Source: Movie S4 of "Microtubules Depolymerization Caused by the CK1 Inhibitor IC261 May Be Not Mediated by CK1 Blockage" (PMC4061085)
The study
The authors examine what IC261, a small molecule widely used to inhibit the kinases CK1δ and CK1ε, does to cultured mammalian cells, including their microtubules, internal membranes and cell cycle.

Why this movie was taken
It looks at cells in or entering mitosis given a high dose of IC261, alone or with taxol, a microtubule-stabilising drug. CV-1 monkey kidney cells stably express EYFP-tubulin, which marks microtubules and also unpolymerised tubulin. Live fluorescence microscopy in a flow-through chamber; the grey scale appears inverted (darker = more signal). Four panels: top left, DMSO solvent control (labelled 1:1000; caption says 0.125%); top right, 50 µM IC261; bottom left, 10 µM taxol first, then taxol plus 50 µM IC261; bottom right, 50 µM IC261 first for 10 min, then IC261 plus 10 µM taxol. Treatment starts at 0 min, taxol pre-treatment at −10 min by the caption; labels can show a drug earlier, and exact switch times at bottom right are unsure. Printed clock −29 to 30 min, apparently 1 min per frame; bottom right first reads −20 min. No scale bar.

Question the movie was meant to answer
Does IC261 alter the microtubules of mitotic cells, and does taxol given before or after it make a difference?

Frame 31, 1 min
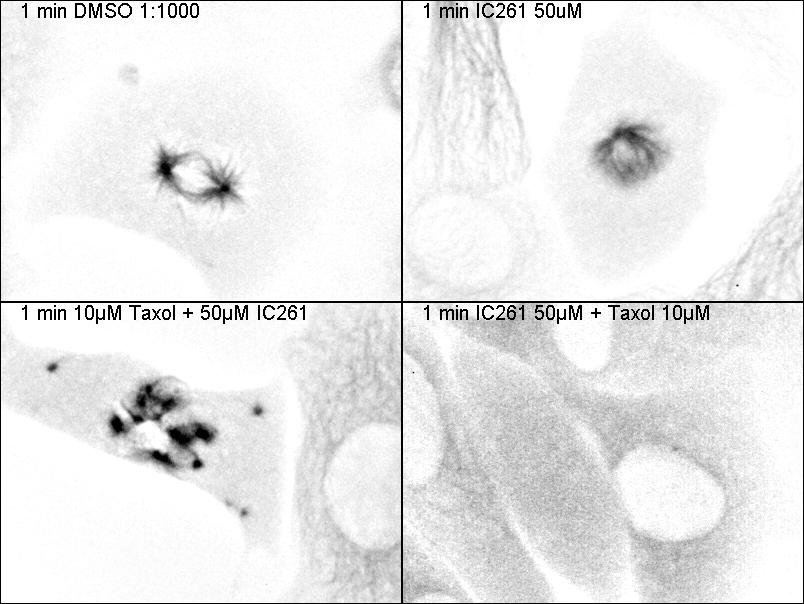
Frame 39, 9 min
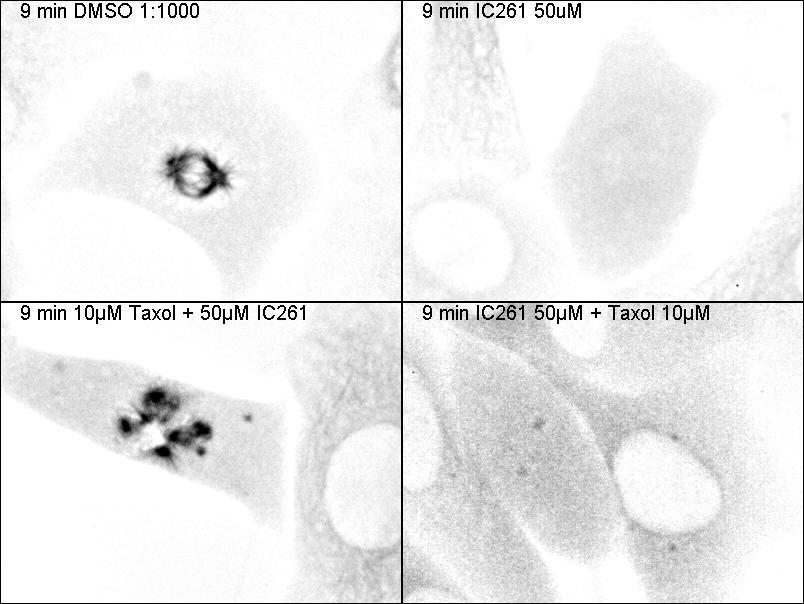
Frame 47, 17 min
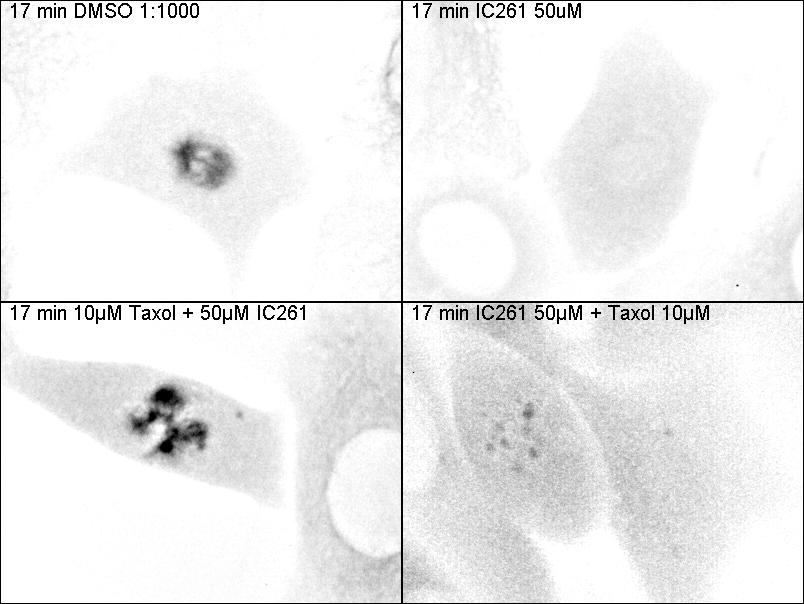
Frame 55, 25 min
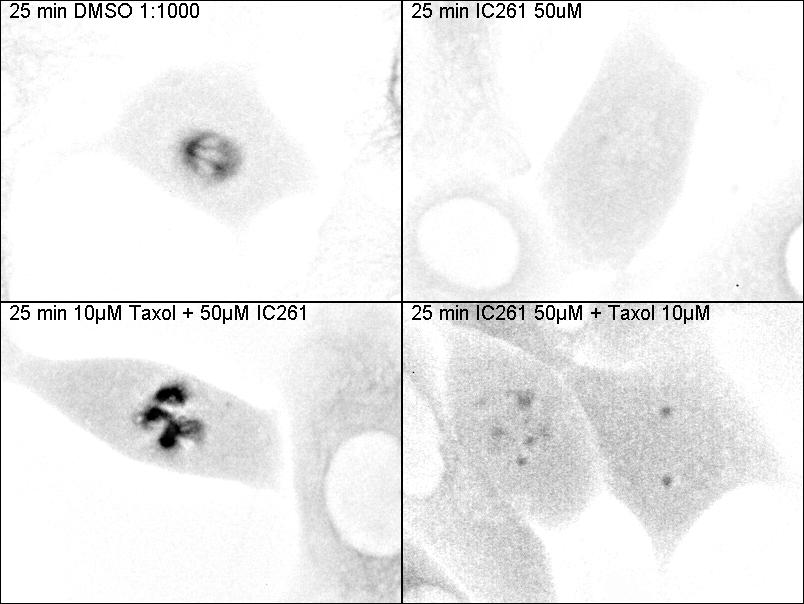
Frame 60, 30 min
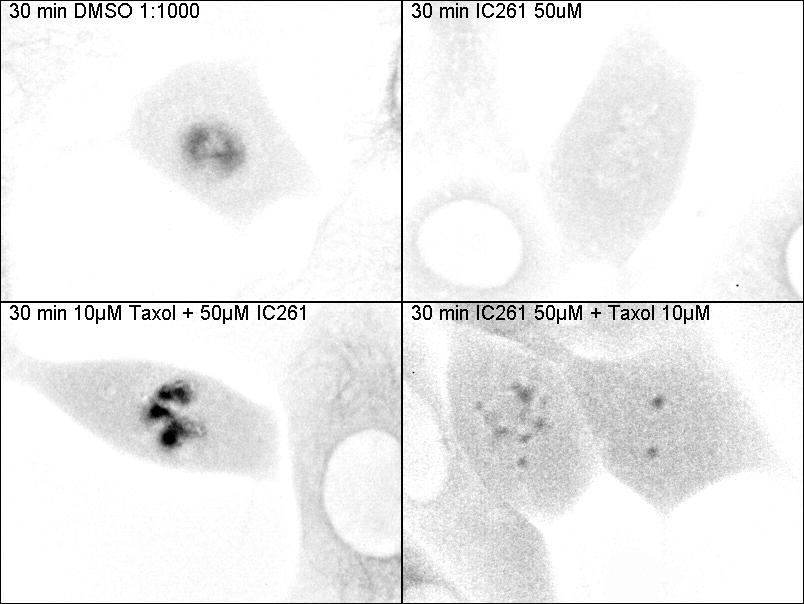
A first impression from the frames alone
Two probable centrosomes converge after envelope breakdown with almost no visible microtubules. Seen: the cell loses its tubulin-free nucleus between about 12 and 15 min. The foci first hold their spacing, then lose about three-fifths of it between 18 and 30 min without building a spindle, while the cell margins retract. Known: in untreated cells pole spacing reflects opposing microtubule motors. Inference: with little polymer between them, the pull may come from actomyosin contraction, gel-like collapse of the former nuclear space, or short undetected microtubules. The delay after envelope breakdown and its overlap with margin retraction favour contraction, but vertical movement during rounding could also shorten the projected distance.

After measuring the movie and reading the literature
Spindle poles draw together as cell rounds up
In one cell that entered division with almost no visible microtubules, the two tubulin spots marking its probable spindle poles stayed apart for about six minutes after the nucleus opened and then moved together while the cell outline shrank, but what pulled them is untested.

What cannot be tested comes first. Nothing here images actin, myosin, chromosomes or depth, and only 1 cell received IC261 and then taxol while entering mitosis. The convergence is seen; its cause is not.

In that cell two tubulin spots, very probably the centrosomes, sit on opposite sides of the nucleus. Tubulin enters the nuclear space at 12-14 min. Spacing stays at 113-118 px until 18 min, then falls to 50 px by 30 min, a 58% loss. The movement is smooth, survives a refocus, and is not mirrored by the neighbour's foci. Tilt alone is unlikely, because both spots stay equally sharp.

Convergence is not peculiar to a cell short of microtubules. All 4 of 4 tracked cells converge: DMSO 111 to about 38 px, Movie S5 before drug 98 to about 63 px, the Movie S3 cell in 3.2 µM IC261 from about 170-180 px to somewhere between 120 and 150 px depending on tracking, and this one. The IC261 cells may start later, about 6 min and roughly 5-9 min after breakdown against 1-2 min in DMSO, but that is 2 cells against 1.

While the spots converge, the outline in frame shrinks by 36% and the cell thickens, as in mitotic rounding. Uniform shortening would account for 39-59 of the 68 px lost, though the lower spot overshoots the model. Rates of spacing and area correlate at 0.94 when smoothed but 0.58-0.76 unsmoothed. This coupling did not extend to the two other cells tested: DMSO rates give -0.33, and in S3 spacing leads the margin and stops shrinking while the margin still moves. Passive carriage by the rounding cell is therefore only my leading reading for this cell, about 45%. Short microtubules are close behind, about 35%: the paper reports re-polymerisation at these poles, the spots brighten, and absence of a bridge was measured without a sensitivity check. Contraction of the perinuclear actomyosin shell fits the timing less well.

The paper prints this cell in Figure 4 row 8 with the spots apart and later close, and does not comment on spacing. The nearest opened paper, PMC6634967, describes microtubule-dependent inward centrosome movement and microtubule-independent chromosome compaction. What is left as new is one slow, late convergence in a cell with no visible spindle, of untested cause. The test is 3D centrin tracking with ROCK, myosin or dynein inhibition.

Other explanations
1. Short or sparse microtubules at the foci with motors or chromosome attachment: about 35%, not separable from the leader here. For: foci brighten 19-30 min; the paper says taxol re-polymerised tubulin at the centrosomes, and reports short microtubules at nucleating centres in the related 3.2 µM cell; S3 spacing stops as poles come beside other tubulin foci; the lower focus outruns bulk shortening. Against: no bridge detected, limited sensitivity; no extra foci in this cell.
2. Actomyosin shell around the former nucleus, or gel-like collapse of the nuclear space: about 10%. For: shell contraction occurs in nocodazole. Against: fastest in the first 6 min after breakdown, when these foci stand still; myosin II inhibition did not significantly change pole distance with microtubules present; the pale nuclear region fades by 14-15 min.
3. Vertical tilt alone: about 5%. It needs about 107 px of height, near the nuclear diameter in these images, while both foci stay equally sharp. Smaller tilt may contribute. No z data.
4. Drift, splice, focus or scaling: excluded as the main cause.
5. Foci not centrosomes: unlikely; position on opposite sides of the nucleus and the paper's arrows; no centriole marker.

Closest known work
PMC6634967 (opened, passages) is nearest: after breakdown, chromosome scatter shrinks by myosin II even in nocodazole; in controls centrosomes show 'rapid MT-dependent inward movement'. Same: inward centrosome movement and microtubule-independent contraction. Left over: centrosome spacing, slower and later, in a microtubule-poor retracting cell (1 cell).
PMC13258745 (opened, passages): same network, nocodazole included; chromosomes tracked, no centrosome spacing without microtubules in the passages read.
PMC7262599 (opened, passages): centrosome congression before breakdown needs microtubule and actin polymerisation and is inhibited by low nocodazole, which speaks for rival 1. Differs: before breakdown, on the envelope.
PMC10791920 (opened, passages): rounding is not the major determinant of prophase centrosome position, which speaks against a simple rounding account; differs: before breakdown.
PMC7423972 (opened, passages): review of rounding and margin retraction; no such pole tracking in the passages read.
PMC5778756 (opened, passages): microtubule loss at mitotic entry in flat cells; not pole convergence.
Rosenblatt et al. 2004: seen only as a reference, not opened.

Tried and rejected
Rejected: splice, drift, magnification or focus jump as main cause; tilt alone. Not found: polymer bridge (uncalibrated). Came out against my reading: DMSO rate correlation -0.33 and area falling after poles settle; S3 spacing leading the margin and no longer shrinking while the margin moves in; the S4 rate correlation dropping from 0.94 smoothed to 0.58-0.76 unsmoothed; the lower focus overshooting the uniform-shortening model; margin creep at 14-18 min without convergence. S3 plateau of 120 px was tracker-dependent. S3 outline too faint for area segmentation; the gain-raised view was no help. The lower focus at 1-7 min is weak and unused. Other cells in S3 already had spindles and were not tracked.

